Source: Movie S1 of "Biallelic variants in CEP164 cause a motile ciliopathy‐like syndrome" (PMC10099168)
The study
The authors describe one adult man with non-cystic-fibrosis bronchiectasis who carries two different stop-gain variants in CEP164 (R576* and Q1410*), one from each parent. CEP164 encodes a protein of the distal appendages of the ciliary basal body. They examine his airway cells by immunofluorescence, electron microscopy and high-speed video.

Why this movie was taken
It is part of the examination of motile cilia in the patient's nasal brushing, a sample of ciliated nasal epithelium. The image is unstained greyscale light microscopy, single panel, with no fluorescent marker. The printed header gives a Photron FASTCAM camera, 500 frames per second, 1/500 s, 512 x 512 pixels, frames 0 to 500, +0 to +1000 ms. About half of the 501 frames are distinct. No scale bar is shown. No healthy control is in this movie.

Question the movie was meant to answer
What do the cilia on this patient's nasal epithelium look like, and how, if at all, do they move individually and relative to their neighbours?

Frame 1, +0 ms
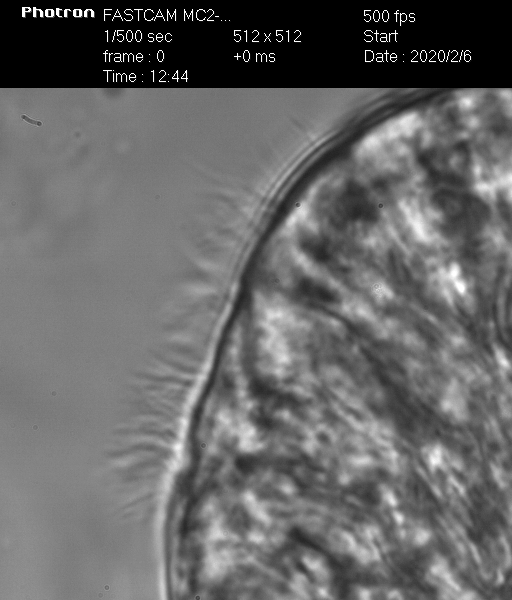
This is the free edge of a strip of nasal epithelium, where columnar cells, packed side by side as the streaked tissue inside the rim, turn their apical surfaces to the fluid. In healthy airway, each multiciliated cell carries a couple of hundred motile cilia, each growing from a basal body docked at the apical membrane. Dynein motors slide the axonemal microtubules to bend each cilium at roughly 10 Hz or more, and neighbours beat slightly out of phase, producing waves that carry mucus. CEP164 sits on the distal appendages that help dock the basal body and start axoneme growth; in mice, losing it from multiciliated cells strips away most cilia. The movie asks what this patient's two truncating variants leave behind.

Cilia have clearly formed: fine, slender shafts project from a long stretch of the apical border, so some basal bodies must have docked and extended axonemes. The cover is uneven, fuller midway along the edge, thinner toward the upper curve, and apparently absent at the lowest stretch, although thin cilia out of focus would also vanish. Shafts lean and curve differently from their neighbours. That could reflect different beat phases or poor alignment; one still cannot separate these, or show whether any cilium moves.

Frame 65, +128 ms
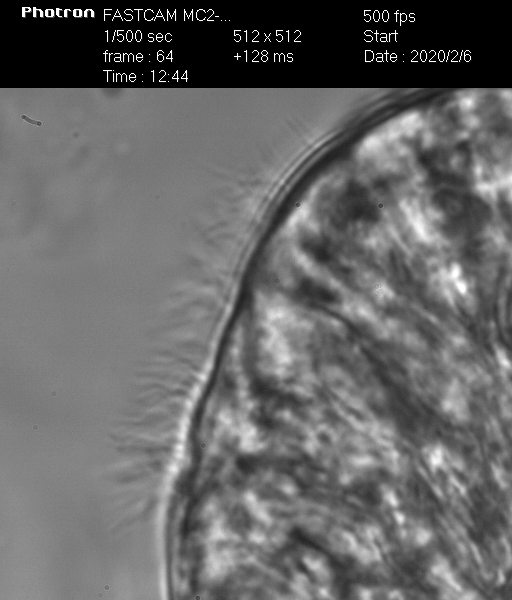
The patient's cilia are motile: shafts along the middle of the apical border change lean and curvature within about 20 ms, while the border and the cells beneath barely move. Drifting tissue therefore cannot explain the motion, and active bending by axonemal dyneins is the likely cause. Some basal bodies have evidently built working motors as well as shafts.

The stroke is unequal in its two directions. Cilia in the upper middle of the edge, arched at about 20 ms, sweep toward the lower border between about 20 and 40 ms; from about 50 ms they drift back toward the upper curve, and are still doing so near 120 ms. Healthy tracheal cilia pair a fast effective stroke with a slow recovery stroke (PMC6197291), so the quick sweep is probably the effective stroke. Only one sweep is finished here, so the beat cannot yet be timed.

At 106 ms these cilia are hooked, late in the slow return, while those further down the border stay straighter, so at least part of the difference in lean reflects beat phase. Whether the offsets form an orderly wave or poor coordination remains open.

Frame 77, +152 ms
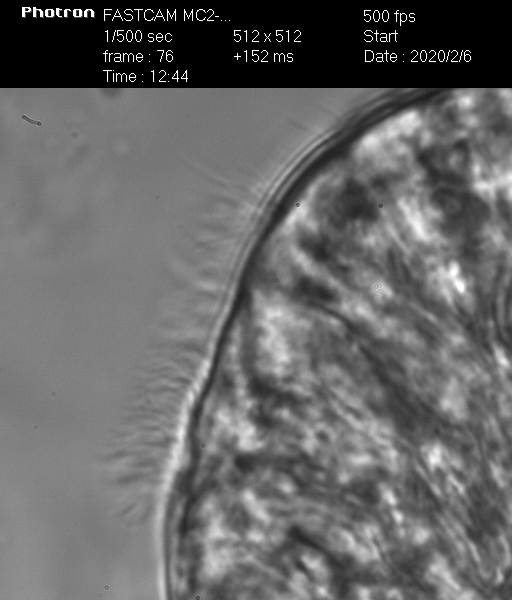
The cilia in the upper middle of the edge make their fast sweep again. From about 130 to 148 ms their shafts swing toward the lower border, fastest near 140 ms, and by 152 ms they have come to rest as a short, fairly straight tuft. The previous quick sweep peaked near 26 ms, so this beat took roughly 115 ms, close to 9 Hz, though from a single interval. The intervening return filled most of that time, which fits a brief effective stroke driven by one set of dyneins and a slow recovery driven by the opposing set.

Cilia on the sparse upper curve sweep toward the lower border at almost the same moment. The denser cilia further down, and the lowest ones, instead drift slowly toward the upper curve, so dynein sliding is at different stages along the epithelium. Adjacent shafts within each patch change largely together, which suggests local coupling, probably through the surrounding fluid; a steadily travelling wave is not yet clear.

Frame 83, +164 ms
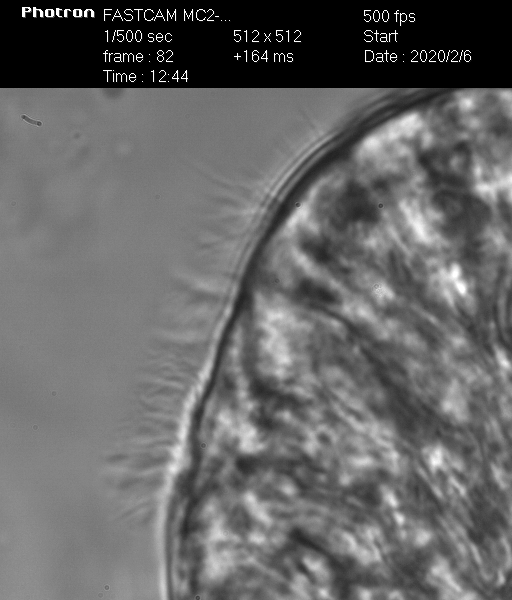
The cilia in the upper middle of the edge are turning from their fast sweep into the slow return. The short tuft left at 152 ms stays almost in place while its shafts lengthen and become clearer, and it drifts only slightly toward the upper curve by 164 ms. Opposing dyneins are probably taking over here, a switch that is slow compared with the sweep before it.

Further down, the dense cilia also move very little. The lowest cilia behave differently: they are still drifting toward the upper curve at 152 ms and have begun to move toward the lower border by 164 ms. The patches therefore remain at different beat phases. No bend visibly passes from one patch to the next, so an orderly metachronal wave is still unproven, although 12 ms is only about a tenth of a beat.

A few isolated cilia on the upper curve also lean slowly toward that end of the border, so the sparsely covered stretch is motile too. Dyneins probably drive this, although flow from neighbours could bend such lone shafts passively.

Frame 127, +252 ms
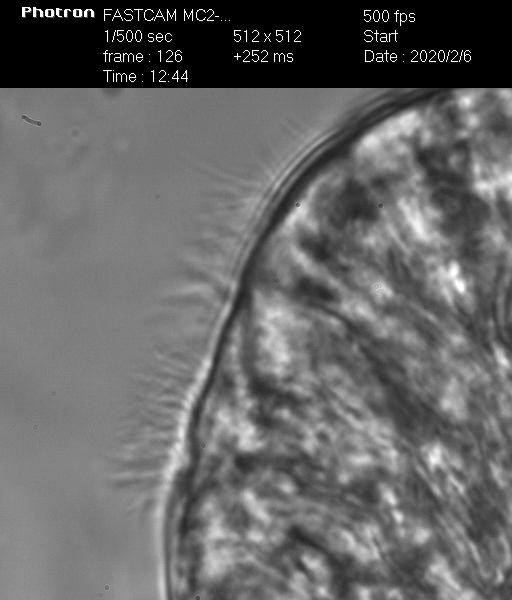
The cilia in the upper middle of the edge spend almost all of this 88 ms in one slow return. Their shafts, fairly straight at first, become gently arched and are carried steadily toward the upper curve, then gather into a hooked tuft by 252 ms. The arch persists as it moves; it does not swing back and re-form. The lower part of the patch starts a quick sweep toward the lower border only from about 246 ms, over 100 ms after the last one. The hooked tuft therefore marks the turn from recovery to effective stroke.

Other cilia keep a different pace. Those on the upper curve sweep quickly near 206 ms, about 70 ms after their last sweep, without the upper middle cilia following. The lowest cilia sweep toward the bare border near 183 ms and then slowly stand out again, and the dense cilia make a smaller sweep at about the same time.

Dyneins are therefore probably active in every patch. If neighbouring patches beat at different rates, their phase difference must keep changing, which would prevent a steady wave.

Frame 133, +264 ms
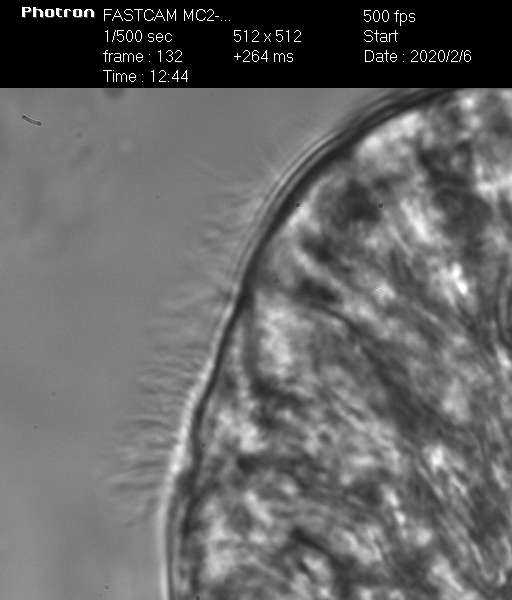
The lower part of the upper middle patch makes its fast sweep, releasing the hooked posture and swinging toward the lower border. The tuft gathered at 252 ms loosens, and by 264 ms its shafts form a looser, fainter fringe with tips trailing that way. Some fading may mean that cilia tilt out of the focal plane, a component of the stroke this side view cannot measure.

The sweep is not shared by the whole patch. Shafts just above, toward the upper curve, are still finishing their slow return, so even close neighbours can be at different beat stages. They may belong to different cells, although cell boundaries cannot be traced here.

The lowest cilia, fairly straight at 252 ms, also sweep, becoming bowed with tips toward the bare border; this follows their last sweep, near 183 ms, by about 80 ms. Two separated patches therefore move the same way for these 12 ms while the dense cilia between them hardly move. That looks more like brief overlap of independent beats than a bend passing along the row.

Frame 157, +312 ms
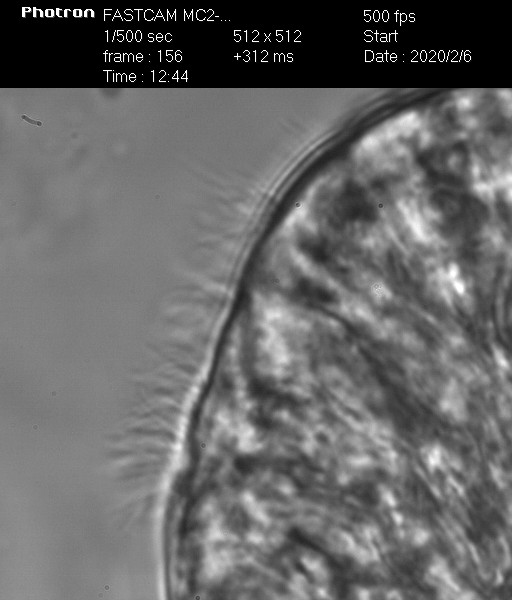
The upper part of the upper middle patch completes the fast sweep that its lower part had just made. Between about 270 and 290 ms these shafts swing toward the lower border, some 20 ms after their neighbours below and about 135 ms after their own previous sweep. By 312 ms many cilia in the patch stand out straighter, and the lower ones have begun their slow return toward the upper curve. A beat this slow, with a delay inside one patch, fits dyneins cycling at their own local pace with only partial coupling.

On the sparse upper curve, the cilia sweep toward the lower border between about 280 and 305 ms and then pause, with a few nearly parallel shafts standing clear at 312 ms. The lowest cilia meanwhile drift back from the bare border, so the lean they shared at 264 ms was brief.

The tissue itself rocks slightly, but this small displacement cannot explain the changing bends. Patches beating with changing relative phase remain a better reading than a fixed, travelling wave.

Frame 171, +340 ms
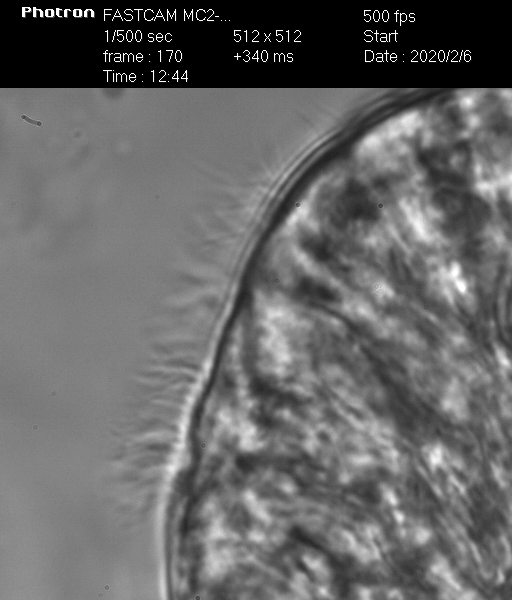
The cilia keep bending in separate local episodes. In the upper middle of the border, the straight fringe of 312 ms becomes faint and hard to resolve by about 326 ms. By 340 ms it re-forms as a few splayed clusters: the upper shafts are moving slowly back toward the upper curve while the lower ones hardly move, so near neighbours are probably not at the same beat stage, although overlapping cilia at different depths could look similar.

Just below, denser cilia end a small sweep toward the lower border, become sharper and nearly parallel from about 326 ms and keep a similar gentle curve to 340 ms. A brief slow phase between opposing dynein strokes, or bending into the focal plane, could explain this. The lowest cilia meanwhile reverse from their slow return to a sweep toward the bare border, going from a long, extended fan to a more crowded fringe. No bend passes between these three patches in order, which again fits local coupling better than a border-wide wave.

On the upper curve, the nearly parallel shafts begin their slow return and lose that arrangement, as a steeper one stands out.

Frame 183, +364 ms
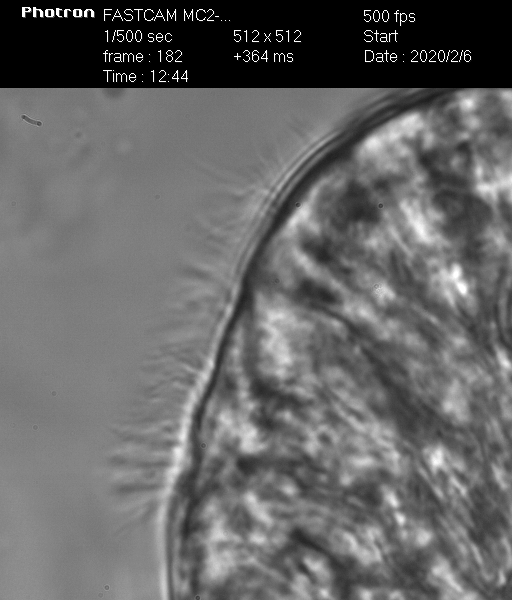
The denser cilia below the upper middle end their slow phase and begin the return toward the upper curve. Their motion that way grows gradually from about 340 ms, some shafts arch close to the border around 352 ms, and by 364 ms their outer parts are harder to trace and several tilt toward the upper curve. A gradual build-up suits a slow recovery stroke better than an abrupt switch between opposing dyneins, though tilt through the focal plane could add to the loss of contrast.

The upper middle cilia are in the same part of their beat. Their splayed clusters are carried quickly toward the upper curve and thin out, leaving a small tuft and faint neighbours. The two patches therefore agree for a moment.

The lowest cilia are not in step: while their neighbours return, they still edge toward the bare border, going from a crowded fringe to long, straighter, roughly parallel shafts. On the upper curve the return slows to a stop by 364 ms. No bend passes from patch to patch, so local coupling remains the better reading.

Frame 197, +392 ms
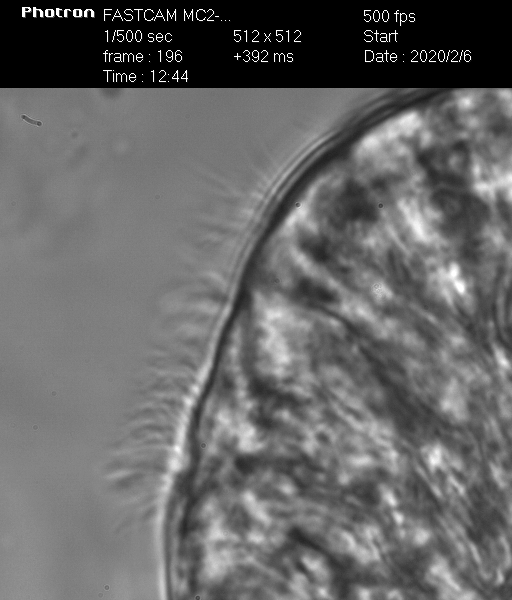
The cilia in the upper middle of the border pass from slow return into a strong fast sweep. Their small tuft and faint neighbours at 364 ms drift on toward the upper curve; a hook forms close to the border around 378 ms, and from about 384 ms the hooked shafts swing together toward the lower border, most still arched at 392 ms. As at 252 ms, the hook marks the turn between strokes. Dynein sliding is probably bending these axonemes near their bases first, with neighbours coupled through the fluid.

Cilia on the sparse upper curve make the same sweep slightly earlier. They move fastest near 372 ms, the few shafts between the two patches near 380 ms, and the upper middle cilia near 388 ms. The stroke thus steps along the border toward the denser end within about 20 ms. That could be a short-lived travelling wave, or chance timing of separate beats.

Any such wave stops early: the dense cilia have only just begun to move the same way by 392 ms, and the lowest, bunched into darker clusters, drift the opposite way.

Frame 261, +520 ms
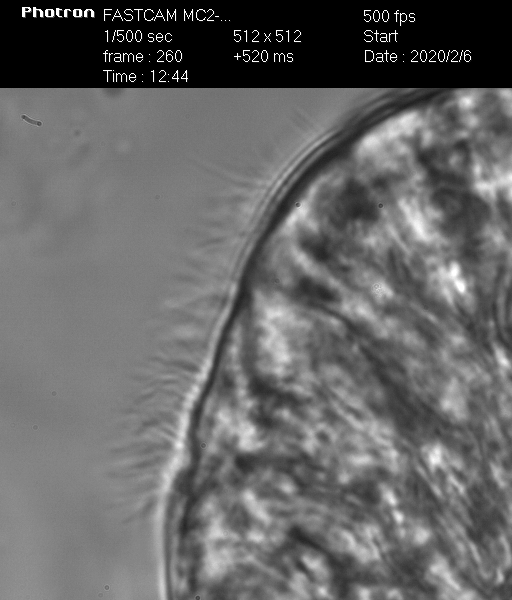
The cilia complete the sweep of 392 ms and are still beating half a second into the recording, so their dyneins keep cycling without visible arrest. In the upper middle of the border the sweep ends by about 415 ms and the shafts, by then straighter, return slowly toward the upper curve. They look faint and hard to trace around 434 to 456 ms. A curved tuft forms near 498 ms as the lower shafts make a weak sweep, while the upper ones are still returning at 520 ms. No other quick sweep interrupts this, so the beat here now exceeds 100 ms and the halves of the patch have separated in phase again.

Elsewhere, the dense cilia sweep near 404 ms, the lowest near 436 ms and the upper curve near 462 ms. All go toward the lower border, so the patches share a stroke direction even when their timing differs. That suggests basal bodies oriented alike.

The lowest border stays bare through every phase sampled. Beating cilia swinging out of focus are therefore an unlikely explanation; cilia there are probably missing, or lie persistently outside the focal plane.

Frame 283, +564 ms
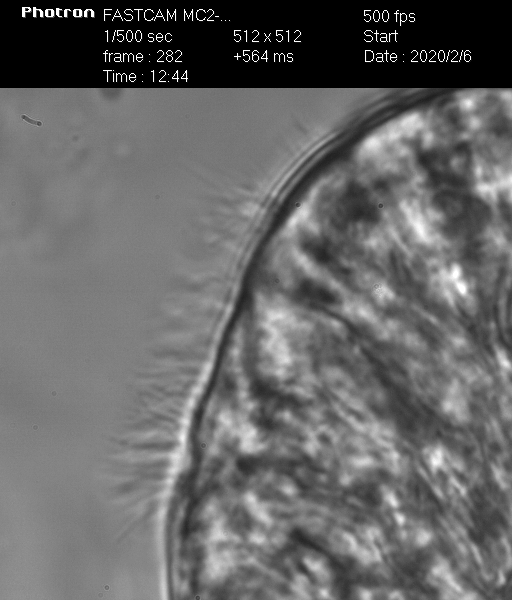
Several patches make their fast sweep at nearly the same time. The lowest cilia swing toward the bare border between about 528 and 548 ms, the sparse upper curve between about 532 and 556 ms, and some upper middle shafts near 537 ms. The sweeps overlap within some 20 ms although dense cilia separate them. By 564 ms these patches are at rest or returning, so the agreement is brief; patches with similar beat rates could meet by chance, or be weakly coupled through the fluid.

The dense cilia take little part. Some shafts arch close to the border around 528 ms, straighten by about 542 ms, grow faint near 550 to 556 ms and are nearly parallel again at 564 ms, with only a slight sweep. Overlap or motion out of the focal plane could hide a larger one. Dyneins have probably reversed sliding in most of the border within these 44 ms.

Working cilia may reflect residual CEP164: the protein is 1,460 residues long, so Q1410* would remove only its tail if the transcript escapes decay. This movie cannot test that.

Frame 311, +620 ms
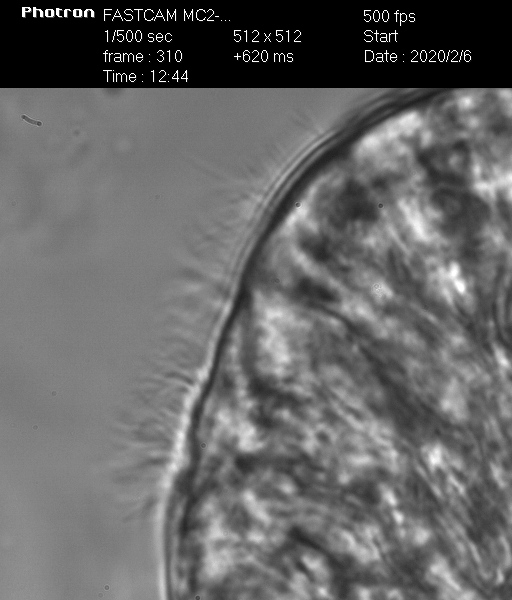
The dense and lowest cilia spend most of this interval in their slow return, leaning steadily toward the upper curve until about 600 ms. As they do, several dense shafts draw into darker, gently arched bundles by 574 to 582 ms, and by 592 ms their outer parts curve together; adjacent shafts are probably carried along by the fluid between them. The lowest cilia remain long and outstretched until about 582 ms, then become fainter and splay at differing angles.

From about 612 ms the stroke turns. The lowest cilia begin a quick sweep toward the bare border, and the lower part of the upper middle patch, arched most clearly near 608 ms, swings the same way. Dyneins have probably switched sliding sides in both. The dense cilia between them hardly move at that moment; at 620 ms many still slant toward the upper curve, some kinked close to the border. No bend links the two sweeping groups, so independent beats that happen to coincide explain them equally well.

The upper curve also returns slowly, mainly around 590 ms. The lowest border is still bare.

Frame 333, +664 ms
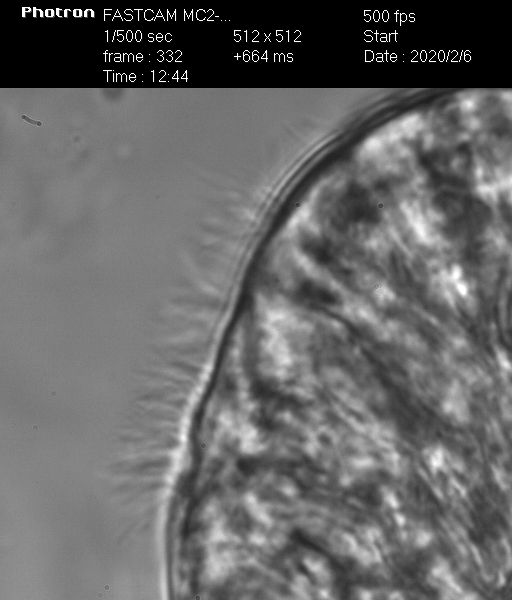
Most of the ciliated border goes through its fast sweep during this interval, and the order runs from the lowest cilia upward. The lowest sweep toward the bare border until about 636 ms. The upper middle cilia, arched into a loose tuft around 628 to 642 ms, swing next, their lower shafts fastest near 652 ms and their upper ones near 660 ms. The upper curve sweeps from about 640 to 660 ms. Around 372 to 388 ms the order had run the other way, from the upper curve down. A sequence that reverses is poor evidence for a metachronal wave and fits patches beating at their own rates.

The dense middle patch sweeps only weakly and loses its kinked bases, so that by 664 ms most of the border carries extended, gently curved shafts.

The lowest cilia gather into dark clusters as their sweep ends, remain bunched to about 656 ms, then open into separate shafts by 664 ms. That quick release argues against permanent sticking by mucus; fluid coupling or overlap in depth could produce the bunching. The cells beneath barely move.

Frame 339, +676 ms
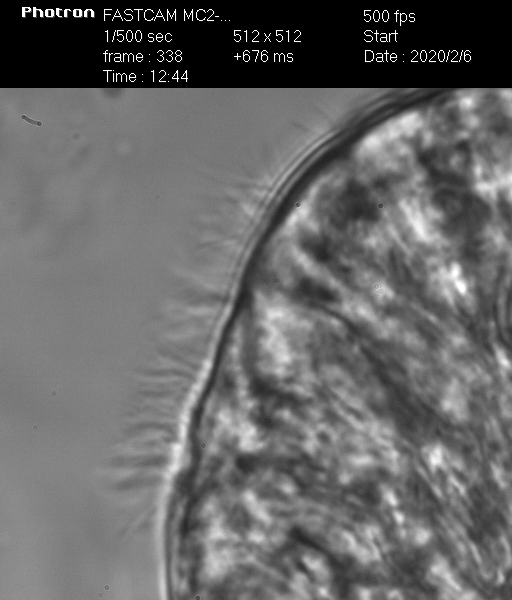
Most of the cilia are in the slow return part of the beat: over these 12 ms they drift gradually toward the upper curve. Only the upper shafts of the upper middle patch are still ending their fast sweep, which stops by about 670 ms. In the dense middle patch, shafts stay extended but become more distinct and nearly parallel, with several outer parts tilting slightly toward the upper curve. The dyneins of the recovery stroke are probably taking over here, though movement into focus could also sharpen the shafts.

The lowest cilia, separate at 664 ms, draw back into a few darker bundles as they return. Returning so soon after release, this bunching again looks more like fluid coupling or overlap in depth than fixed adhesion. The upper curve also begins a slow return, so nearly the whole border now moves the same way, a brief agreement that follows the closely spaced sweeps just before.

Sampling here is only a few milliseconds apart, and still no bend travels between patches. The interval is too short, however, to exclude a slower wave.

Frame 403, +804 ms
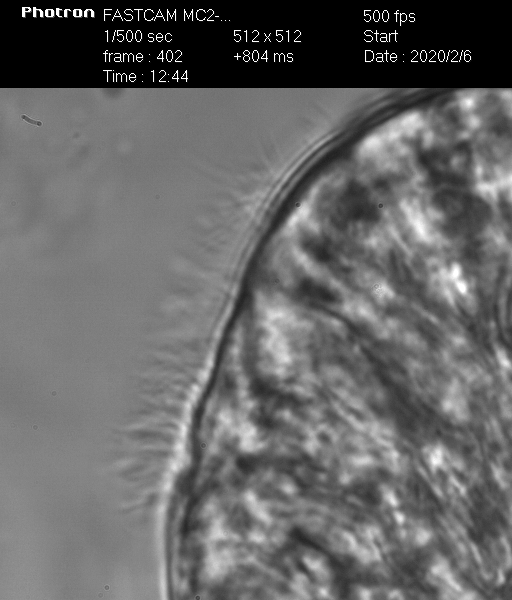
The slow return seen at 676 ms continues in the upper middle of the border until about 715 ms, and then the patch divides. An arched tuft is most strongly hooked near 718 ms; its lower shafts swing toward the lower border around 724 to 736 ms. The upper shafts stay leaning toward the upper curve, draw together near 748 to 764 ms and make their own fast sweep only around 766 to 780 ms, leaving a looped tuft near 782 ms that loosens by 804 ms. The two bends therefore belong mainly to neighbouring groups of cilia, not to successive beats of one group. The upper shafts last swept near 660 ms, so their beat took about 112 ms.

The other patches keep their own timing. The upper part of the lowest group sweeps between about 720 and 748 ms and the upper curve near 744 ms. From about 772 ms the lowest cilia return slowly, partly bundled. This spread of phases, inside a patch as well as between patches, favours weak or intermittent coupling over a stable metachronal wave.

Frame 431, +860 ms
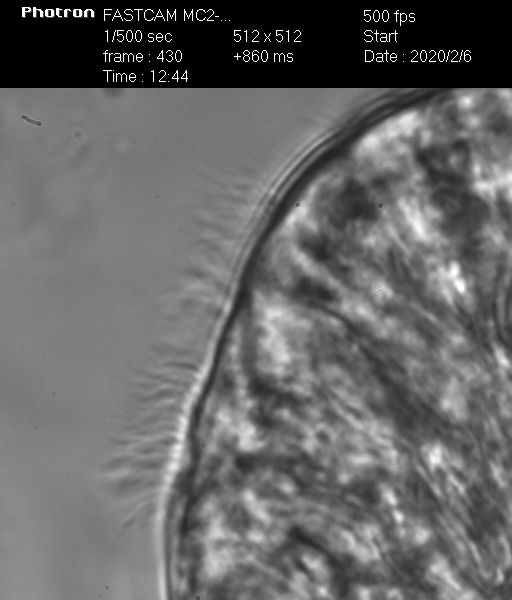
The dense and lowest cilia make a broad fast sweep while the upper middle cilia are still in their slow return. Between about 812 and 836 ms shafts along both lower patches swing toward the bare border together, the widest stretch of shared motion so far at that end. Fluid coupling between patches of similar beat rate could produce it.

In the upper middle of the border, the loosened tuft of 804 ms moves slowly toward the upper curve. It gathers by about 832 ms and is hooked most clearly around 842 to 850 ms, without any quick sweep since about 772 ms. The hook is again the late part of recovery, so hooks near 718, 782 and 842 ms cannot be counted as beats. By 860 ms the tuft is only beginning to open toward the lower border.

Above the tuft, the sparse shafts sweep from about 840 ms and become clearer and nearly parallel by 860 ms. Dynein cycling therefore continues with unlike phases along the border, and no bend visibly links the lower sweep to the upper one.

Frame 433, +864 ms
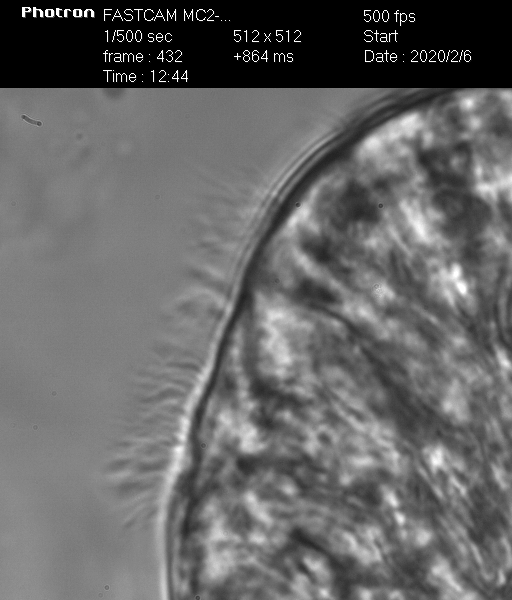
The cilia advance only a small fraction of a beat in these 4 ms, about one-thirtieth of the 110 to 135 ms cycle of the upper middle patch, so none completes a stroke. In that patch, a few shafts still arch from near their bases, with tips toward the lower border, and have just begun to move that way. The slow return is therefore giving way to the fast sweep here, as dyneins on the opposite side of these axonemes probably take over.

Just above them, the nearly parallel shafts are already sweeping toward the lower border and separate into looser groups. Their alignment was brief, as expected if they were passing through a similar posture rather than holding still, though a slight change of focus could contribute. The dense cilia below keep their gentle curve but drift toward the upper curve, and the lowest fan draws slightly closer into bundles. Such unequal changes fit local beat phases, but 4 ms is too short to test for a travelling wave.

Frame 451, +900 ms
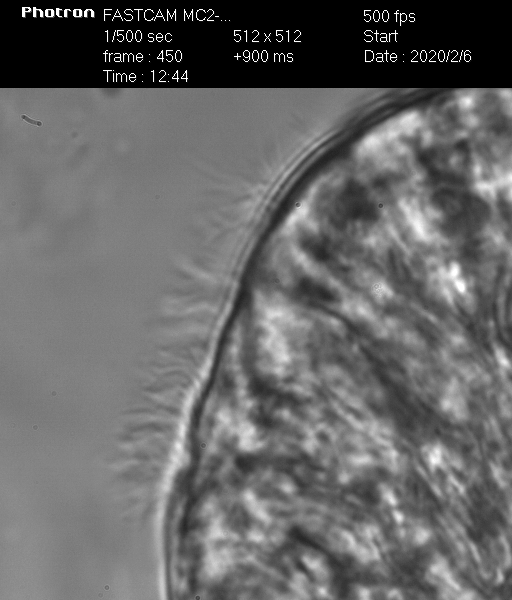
The cilia in the upper middle of the border make their fast sweep in two steps. The lower shafts, arched at 864 ms, swing toward the lower border until about 884 ms; the upper ones, still leaning toward the upper curve, follow between about 884 and 898 ms. By 900 ms a straighter, outstretched fringe replaces the arch. The same delay of roughly 20 ms separated these two groups near 256 and 276 ms, so they may be neighbouring cells that fall into step loosely but not exactly. The upper shafts last swept near 772 ms, about 120 ms earlier, close to 8 Hz.

The dense and lowest cilia do the opposite for nearly the whole interval, drifting toward the upper curve in their slow return. Their slant that way around 876 to 882 ms is part of recovery and is not passed up the border to the upper middle, which is moving the other way. The lowest cilia loosen their dark bundles from about 882 ms and turn toward the bare border only near 896 ms. The sparse upper curve is also returning.

